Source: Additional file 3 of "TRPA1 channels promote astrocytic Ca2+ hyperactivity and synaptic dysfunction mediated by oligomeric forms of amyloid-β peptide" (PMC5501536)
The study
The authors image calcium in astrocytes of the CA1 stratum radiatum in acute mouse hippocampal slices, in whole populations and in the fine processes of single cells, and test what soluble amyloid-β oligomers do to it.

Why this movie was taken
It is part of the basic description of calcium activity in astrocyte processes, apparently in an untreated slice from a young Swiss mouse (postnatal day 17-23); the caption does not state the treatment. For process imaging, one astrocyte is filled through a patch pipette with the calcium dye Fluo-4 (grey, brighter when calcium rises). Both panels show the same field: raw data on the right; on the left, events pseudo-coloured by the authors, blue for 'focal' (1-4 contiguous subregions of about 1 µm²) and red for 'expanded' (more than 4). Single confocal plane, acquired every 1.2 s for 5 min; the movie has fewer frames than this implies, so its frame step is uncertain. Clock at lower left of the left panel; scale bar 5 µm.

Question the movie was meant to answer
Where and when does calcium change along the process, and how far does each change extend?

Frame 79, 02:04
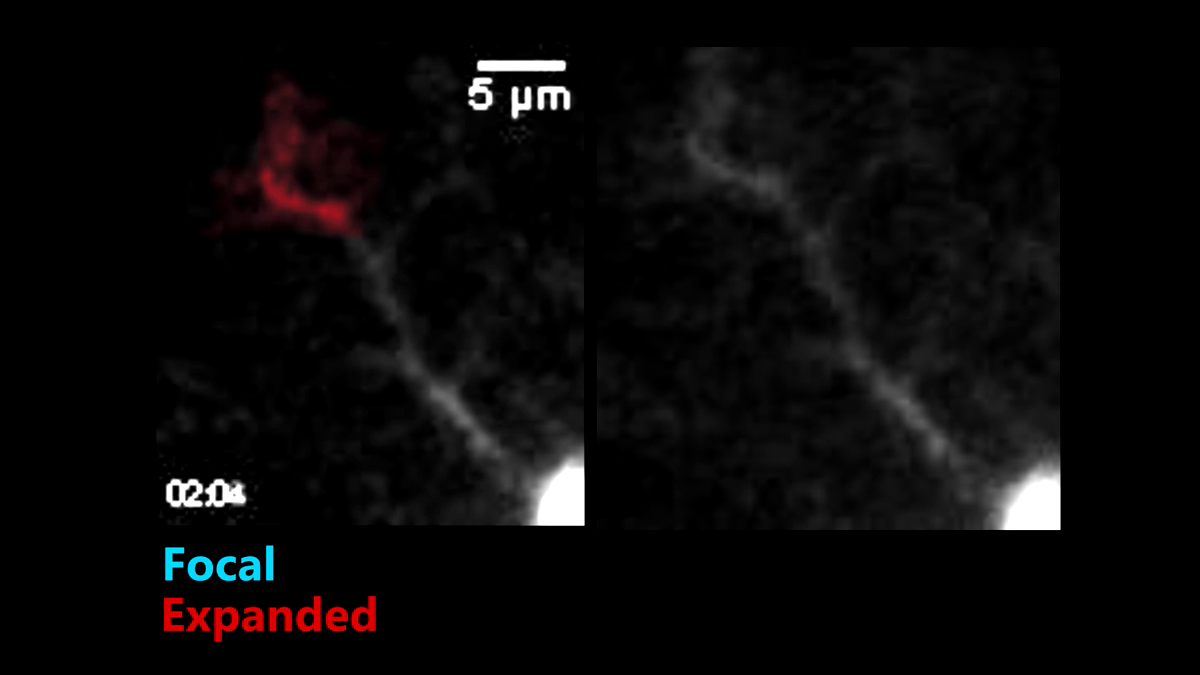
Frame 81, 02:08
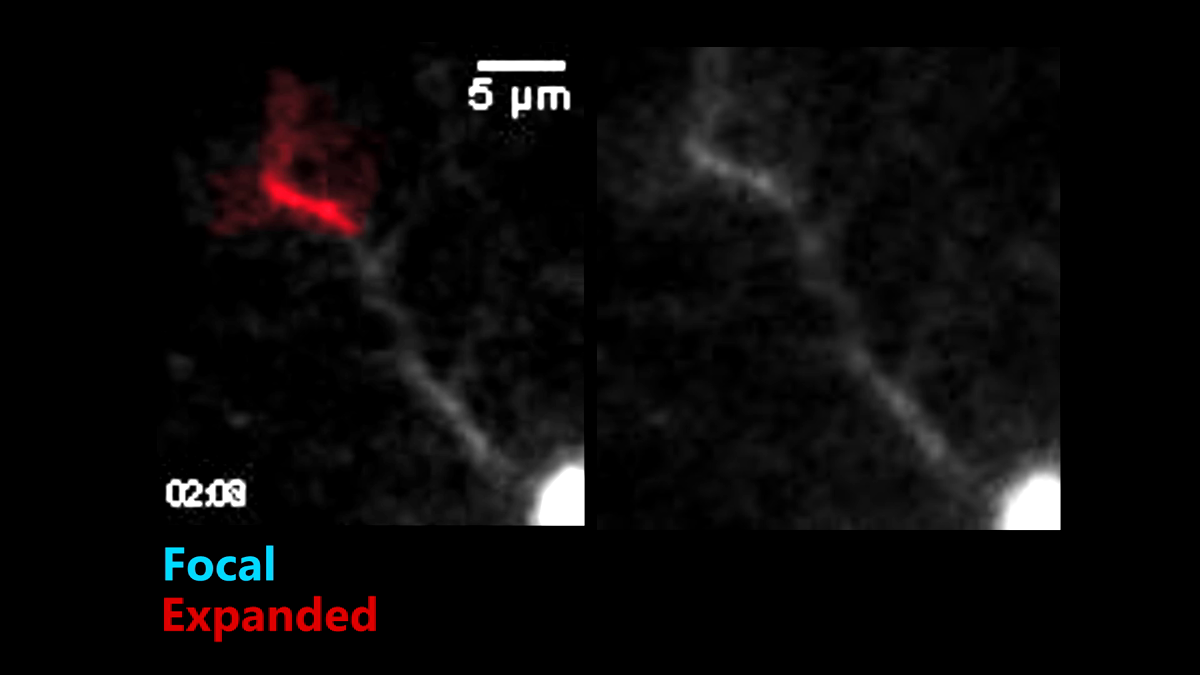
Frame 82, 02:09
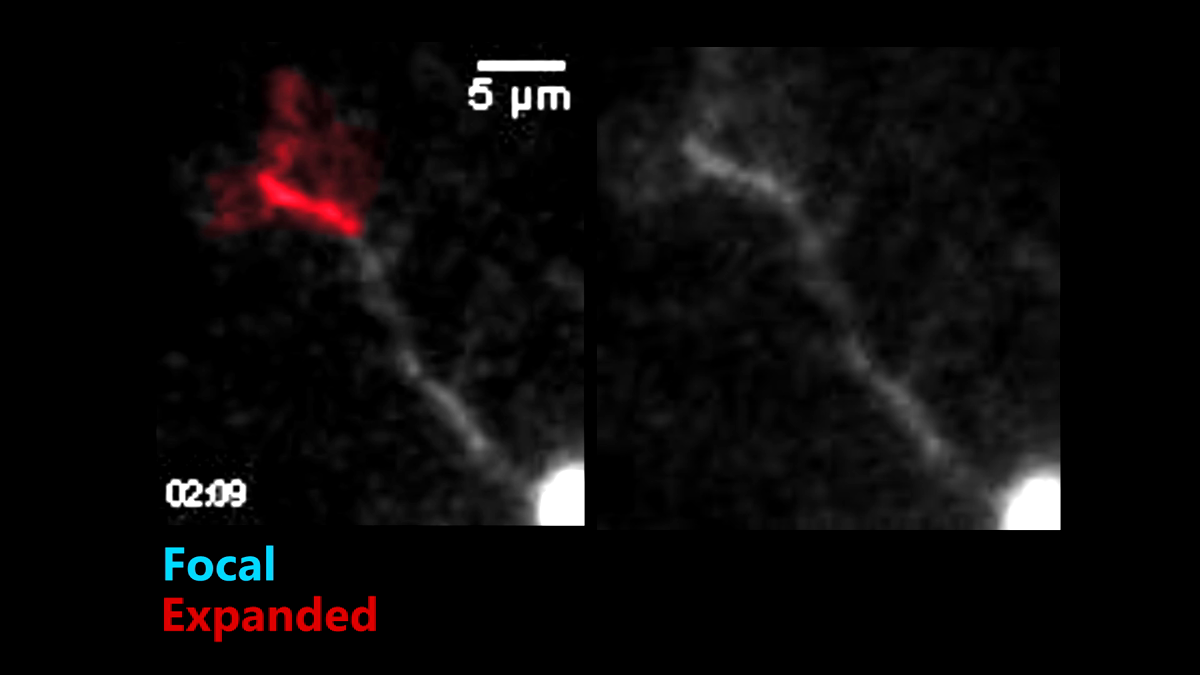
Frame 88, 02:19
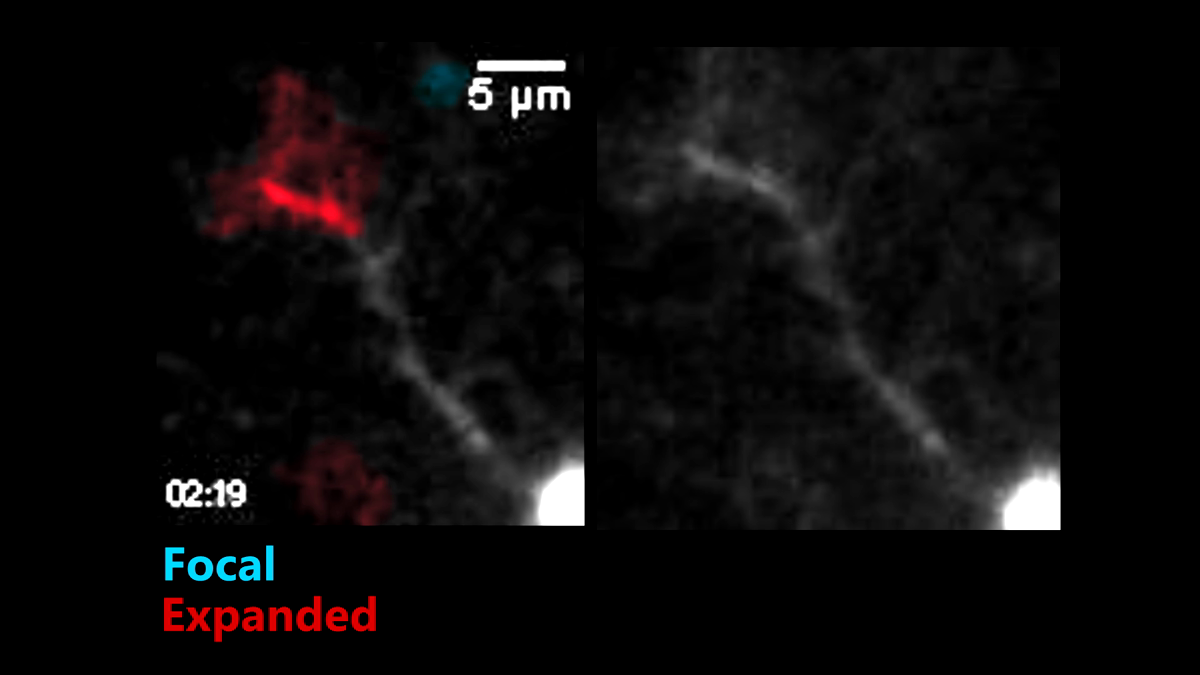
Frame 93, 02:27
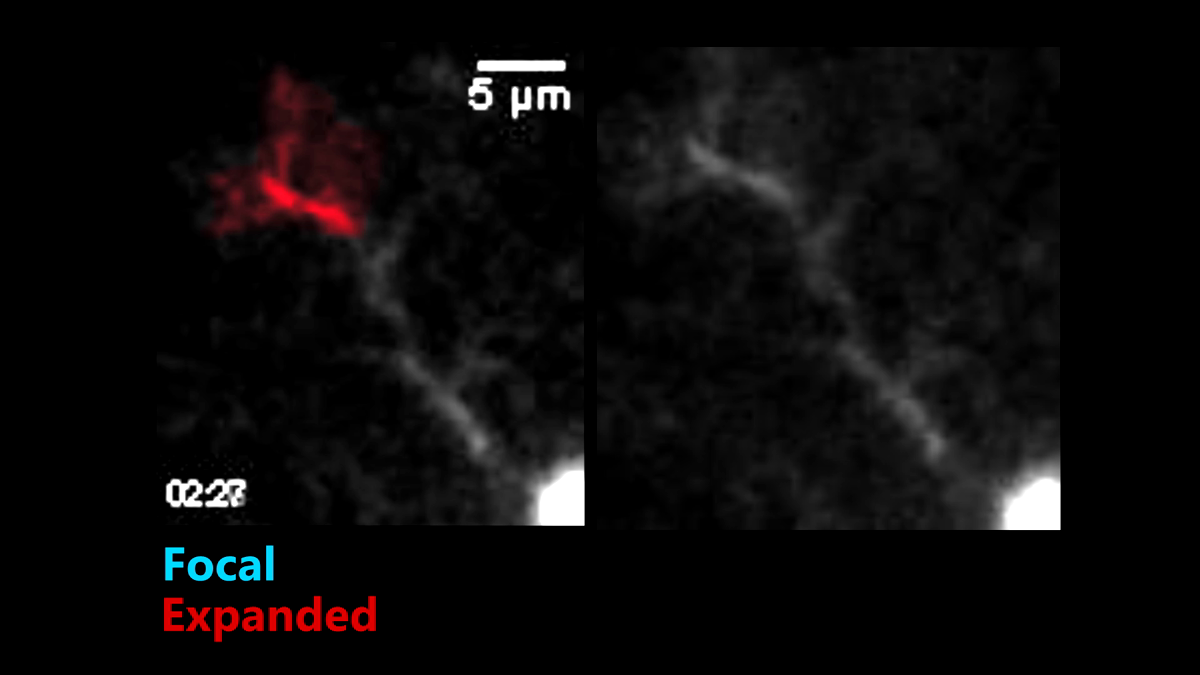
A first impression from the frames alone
A long outside-in calcium rise passes the fork but fades within about 5 µm of shaft. The limb rises to more than three times rest and stays marked for about 53 s, while most other marks last seconds. The continuation beyond the bend leads, the fork end lags (about 2 µm/s), and the fork gains only about half. The shaft near the soma does not follow. A thick junction could dilute calcium or IP3, or shaft stores could be less excitable, making the fork a filter between a branch and the cell. Such a long plateau also needs sustained release or entry, perhaps store-operated entry, rather than one short release.

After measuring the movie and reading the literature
Astrocyte branch calcium rise fades towards the soma
In one astrocyte, a single strong and long calcium rise began in the outer part of a branch, reached the next few micrometres towards the cell body with seconds of delay and faded before the soma, losing most of its strength before the branching point.

The evidence is one event in one branch of one astrocyte. The only other movie is fixed tissue, so repetition cannot be tested. Volume imaging, calibre measurement and drug tests that the mechanism needs cannot be run, and the claim that the fork gates calcium is therefore unproved.

The rise itself is real. The outer limb climbs to about three and a half times rest without saturation, while the tissue stays in register and the soma-side shaft is unchanged. The authors' red mark covers 33 frames, about 51 s. The raw signal outlasts it: it falls below half near frame 109, humps again at 117-131 and is still well above rest at the end. Slow brightening elsewhere means focus or dye change may feed that last part.

The order is from outside inwards, but not as one steady front. The continuation leads the limb by 2.3 s (1.6-2.7), the limb lights together within error, and the stretch just beyond it lags by 2.0 s (0.7-2.5). The source may lie outside the plane.

The signal fades before the soma. The fork lies at 12.8 µm, yet gain falls from about 72 grey levels at 9 µm to 20 at 12 µm. Small gains continue to about 19 µm, and the other branch at the fork gains too. The second hump also fades before the fork.

Is the fork special? My first answer, that uniform diffusion and removal suffice, failed a further test. A local extra loss improves the fit by 0.020-0.021, against at most 0.0004 in all 16 uniform simulations, and the improvement survives flank subtraction and a moved source. Its position is 12 µm in absolute signal and 13.5 µm in relative signal, either side of the fork; a sink planted at the fork was recovered at 12.5-13 in 16 of 16 simulations. The simulations lack uneven calibre, and the stretch before the fork is dim. A thin or out-of-focus segment, passive dilution at the fork, or weaker shaft stores remain open; only the uneven loss is seen.

The long plateau suggests a sustained source. The paper shows process events need external calcium (Fig. 2d), but nothing identifies store-operated entry.

The paper paints this event as expanded (Fig. 1h); its process figures plot activity, frequency and size, not direction, fading or duration. Distal events that decay before the soma are already described (PMC11089000), as is width-dependent spread at finer scale (PMC7170846). What is left is one micrometre-scale profile across one fork.

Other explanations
(a) Fork as filter: passive dilution into two onward paths, or less excitable shaft stores. For: local extra loss beats uniform simulations; relative step at s~13 (0.59 observed, 0.81 uniform model); the other branch gains too. Against: about 70% of absolute gain is lost before the fork; favoured position differs by normalisation and never falls on 12.8; a pure conductance barrier barely helps (rms 0.174 to 0.173). 0.3; passive more likely than active, neither tested. (b) Uneven calibre or a dim, partly out-of-plane stretch at s 10.5-12 producing the same profile. For: that stretch is dim in the kymograph, and absolute and flank-subtracted fits place the loss at 12. Needs a volume stack with a calcium-insensitive dye; cannot be run. 0.45. (c) Focus or movement mimicking the rise: xy shift <=0.12 µm at onset, soma and shaft steady, ordered lags. 0.03 for onset; 0.35 as contributor to the late residual. (d) Arrival through out-of-plane fine processes: limb lights simultaneously within error; visible fans rise at frames 79.8 and 80.5, with or after the limb, so they are not the visible source. 0.4 that the true origin is out of plane; cannot be tested in one plane. (e) Blur from the bright limb as the main proximal signal: flanks do gain, but blur predicts no 2 s lag. 0.15. (f) Store-operated entry sustaining the plateau: not testable here; the source paper shows dependence on external calcium without naming this route.

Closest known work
Nearest: PMC11089000 (opened; hippocampal astrocytes, awake mice): signals run from distal processes to soma over seconds, and 'some events started in distal processes but then decayed and failed to activate the cell body'. Same: direction, timescale, failure before soma. Differs: in vivo, averaged delay maps, no fork profile. PMC7170846 (opened): spread between nodes, mostly branch points; amplitude ratio depends on shaft width, not length (16 events); same idea of geometry controlling passage, at 0.2-0.3 µm scale, organotypic slices. PMC7068654 (opened): high resting calcium goes with smaller amplitude, low local volume fraction with larger; an alternative reason for smaller shaft gain. PMC6028739 (opened): discusses amplification of leaflet signals by branch stores; event durations follow a power law, so occasional long events are expected. PMC11524972, PMC4632942, PMC8533159 (opened): nothing on fork attenuation in passages returned. Bindocci 2017 and Di Castro 2011 not opened. Left as new: only a micrometre profile of one event across one fork, with uneven loss near it.

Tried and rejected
Uniform attenuation as a full account (my earlier draft): rejected by a check. Steady 2 µm/s front: limb lag zero within error. Fork barrier: fitted transmission 0.34-0.74, rms almost unchanged. Earlier position scan: sink at 13.5, 12 or 11.5 µm by normalisation. A model run with the fork wrongly at 11.5 µm gave zero sink; superseded. Focal shaft event at frames 44-46 as reverse-direction test: too noisy. Saturation, repeated frames, large xy drift: none. Frame noise correlates 0.44-0.51 over one frame, so sub-frame lags are not interpreted. A check returned nothing and the drift part of a check failed; both rerun.

